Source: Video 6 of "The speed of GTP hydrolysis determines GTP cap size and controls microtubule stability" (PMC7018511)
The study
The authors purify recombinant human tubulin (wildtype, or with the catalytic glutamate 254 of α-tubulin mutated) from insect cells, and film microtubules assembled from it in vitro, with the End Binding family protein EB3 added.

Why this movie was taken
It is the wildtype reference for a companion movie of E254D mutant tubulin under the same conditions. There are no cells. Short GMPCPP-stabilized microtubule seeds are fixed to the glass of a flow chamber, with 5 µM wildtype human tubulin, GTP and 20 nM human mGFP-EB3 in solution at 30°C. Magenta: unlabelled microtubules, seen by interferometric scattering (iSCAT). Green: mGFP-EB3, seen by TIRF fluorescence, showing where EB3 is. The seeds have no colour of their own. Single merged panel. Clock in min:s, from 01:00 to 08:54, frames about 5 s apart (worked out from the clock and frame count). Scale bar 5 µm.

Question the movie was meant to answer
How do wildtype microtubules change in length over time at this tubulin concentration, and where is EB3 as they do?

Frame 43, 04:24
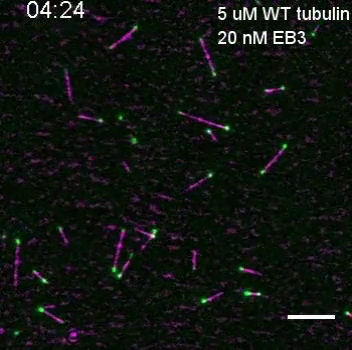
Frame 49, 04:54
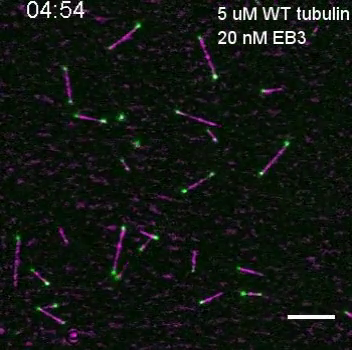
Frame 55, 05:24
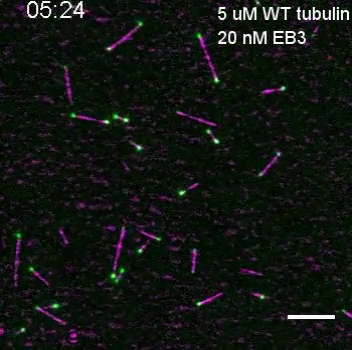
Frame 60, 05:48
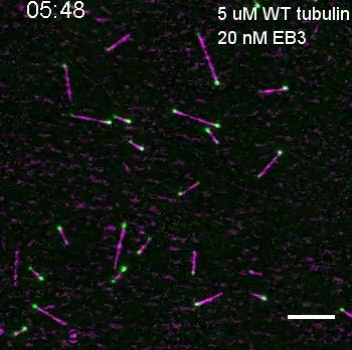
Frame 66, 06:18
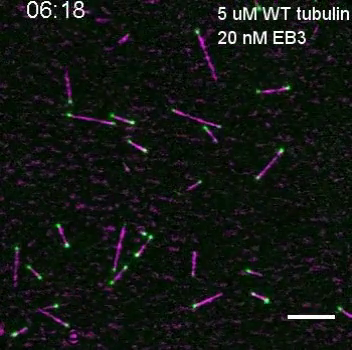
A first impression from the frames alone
A polymer that elongates for minutes with very little EB3, then collapses in one run. Seen: this polymer starts at about 1 µm and lengthens slowly to roughly 2.5-3 µm by 07:28. For most of that time it has only faint, intermittent EB3, while neighbours growing at similar or slightly higher rates carry bright spots. EB3 becomes clearer at the upper end at 07:28. By 07:44 the polymer is under 1 µm, so most of it was labile lattice and not seed. Established: EB comet intensity normally rises with growth speed, and caps are thought to protect ends. Inference: very slow growth could leave an EB-site zone below detection and still be protective, or this end could have a different lattice or protofilament number with low EB3 affinity. It is the clearest case here of EB3 being a poor readout of stability.

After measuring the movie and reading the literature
Slow microtubule end carries dim EB3, then stalls
One slowly growing microtubule end carries a dim but almost continuous EB3 signal, mostly because it grows slowly, then loses about half of that signal, hardly grows for about 75 seconds, and collapses back to its seed.

EB3 binds the recently added region near a growing microtubule end; the slower the growth, the shorter that region and the dimmer the EB3. The first reader saw a polymer that seemed to grow for minutes almost without EB3 and then collapse, and took it as a case where EB3 reads stability poorly. The cause cannot be tested in this movie: no polarity, lattice or height readout exists.

The growth and collapse are real in this one polymer: about 1.0 to 3.1 µm, then 0.85 µm within two frames after frame 80. The EB3 description needs correcting. Only the lower end grows, at 5.1 nm/s, and EB3 follows it almost without a break through frame 64; over magenta it looks white. The spot at 07:28 belongs to the opposite end, which flashes without lasting growth.

Is it too dim for its speed? Mildly, perhaps. Over 104 windows from other ends the target sits between +0.2 and -1.1 sd, and over 27 ends at +0.06 sd. That second figure is flattered by seed-like ends with little EB3. Among 23 cleaner ends EB3 still rises with speed (Spearman 0.74), but the target has the lowest median, -1.35 sd, and its faster windows reach -2.7. Slow growth explains most of the dimness; lower affinity or tilt could add to it. The slower end is also dimmer in 6 of 6 microtubules in Videos 4 and 7.

In frames 65-80, about 75 s, the tip nearly stops and EB3 falls by half, to about the 95th percentile of EB-free lattice. Of 30 scored catastrophes, this end is below an excess of 50 for 16 frames beforehand; the other 29 are below it for 0-4. At a threshold of 35 the difference vanishes, so weak EB3 probably remains. One other end shows a short stall of four frames. A stationary speck appears at the tip only once the tip arrives, and stays after collapse: a stuck tip or a remnant, not a proven obstacle. Videos 4 and 7 have too few catastrophes to test this.

The speed relation is established. The nearest paper opened, PMC4829430, links growth speed, EB cap size and stability, with a 7.3 s delay after washout; PMC13322201 and PMC6398475 report the same scaling. Fig. 3e of the source shows similar kymographs without a long stall. What is left is one unexplained stall, in which EB3 falls before the end fails. That does not support the claim that EB3 is a poor readout.

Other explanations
1) Lower EB3 affinity from a different lattice or protofilament number: FOR, dimmest of 24 ends, mildly below trend; AGAINST, z = -1.35 is within scatter, and f54-63 is brighter (excess about 80-105). Untestable here. 15%.
2) End tilted out of the TIRF field, or uneven illumination: FOR, TIRF decays faster with height than iSCAT; AGAINST, EB3 is seen at this tip in f1-64 and at the other end of the polymer in f72-80, though these do not give the tip's height. 10%, partly able to add to the dimness.
3) Stall caused by a particle pinning the tip: FOR, a stationary speck at the stalled tip stays after collapse (red 35-60 for 16 frames, f82-97, against about 13 before the tip arrived). The lack of signal before arrival means it came with or after the tip, so it may be a remnant or a stuck tip rather than a pre-existing obstacle. About 40% for the stall.
4) Stall as spontaneous slow-down with a tiny cap: FOR, weak EB3 remains above 35 in most stall frames; AGAINST, unusual length. About 40% for the stall.
5) Display or codec artefact: magenta bleed-through was fitted (G = 0.33 x min(R,B) + 17) and removed, but the residual stall signal (about 39) is within the upper tail of that fit. The iSCAT channel was Kalman filtered, which can blur timing, but not by 16 frames on the evidence of other collapses. About 20% for the low residual level.

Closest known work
Nearest: PMC4829430 (passages and Discussion opened). Same: EB cap size rises with growth speed and predicts momentary stability; catastrophe when end sites fall to 15-30%; it cites earlier reports of EB-site reduction before steady-state catastrophe. Differs: Mal3, plus ends, tubulin washout, mean delay 7.3 s; here one end at constant tubulin stays about 75 s with low EB3.
PMC13322201 (opened): states that EB comet size scales linearly with growth rate, citing many in vitro and cell papers. Same relation, no stall in the passages returned.
PMC6398475 (opened): EB1, EB2 and EB3 signal correlates with assembly rate in vitro. Same relation only.
PMC7018511: source, opened.
Not opened: Strothman et al. 2019 (cited; not found by search).
Left as new: only the single long stall, unexplained.

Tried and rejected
Nine tracked ends with crossing or failed tracking (6small L/R, 4midleft R, 11R, 18L/R, 19L, 12R, 5cen L) were left out of the trend and catastrophe counts. I then viewed their kymographs: no comparably long low-EB3 stall followed by collapse was clear, but 5cen L has patchy, fading EB3 before its loss near f81 and 18R carries faint EB3 with almost no growth; neither was scored numerically. First automatic trend, unrestricted catastrophe list and dark-run search contain tracking failures and are not used as counts. The reassuring per-end z of +0.06 depended on including seed-like ends; the stricter test is less favourable. Removing those 4 ends was done after seeing their values. No zero-difference frame pairs; mean frame difference drops around f10-18, away from the stall.

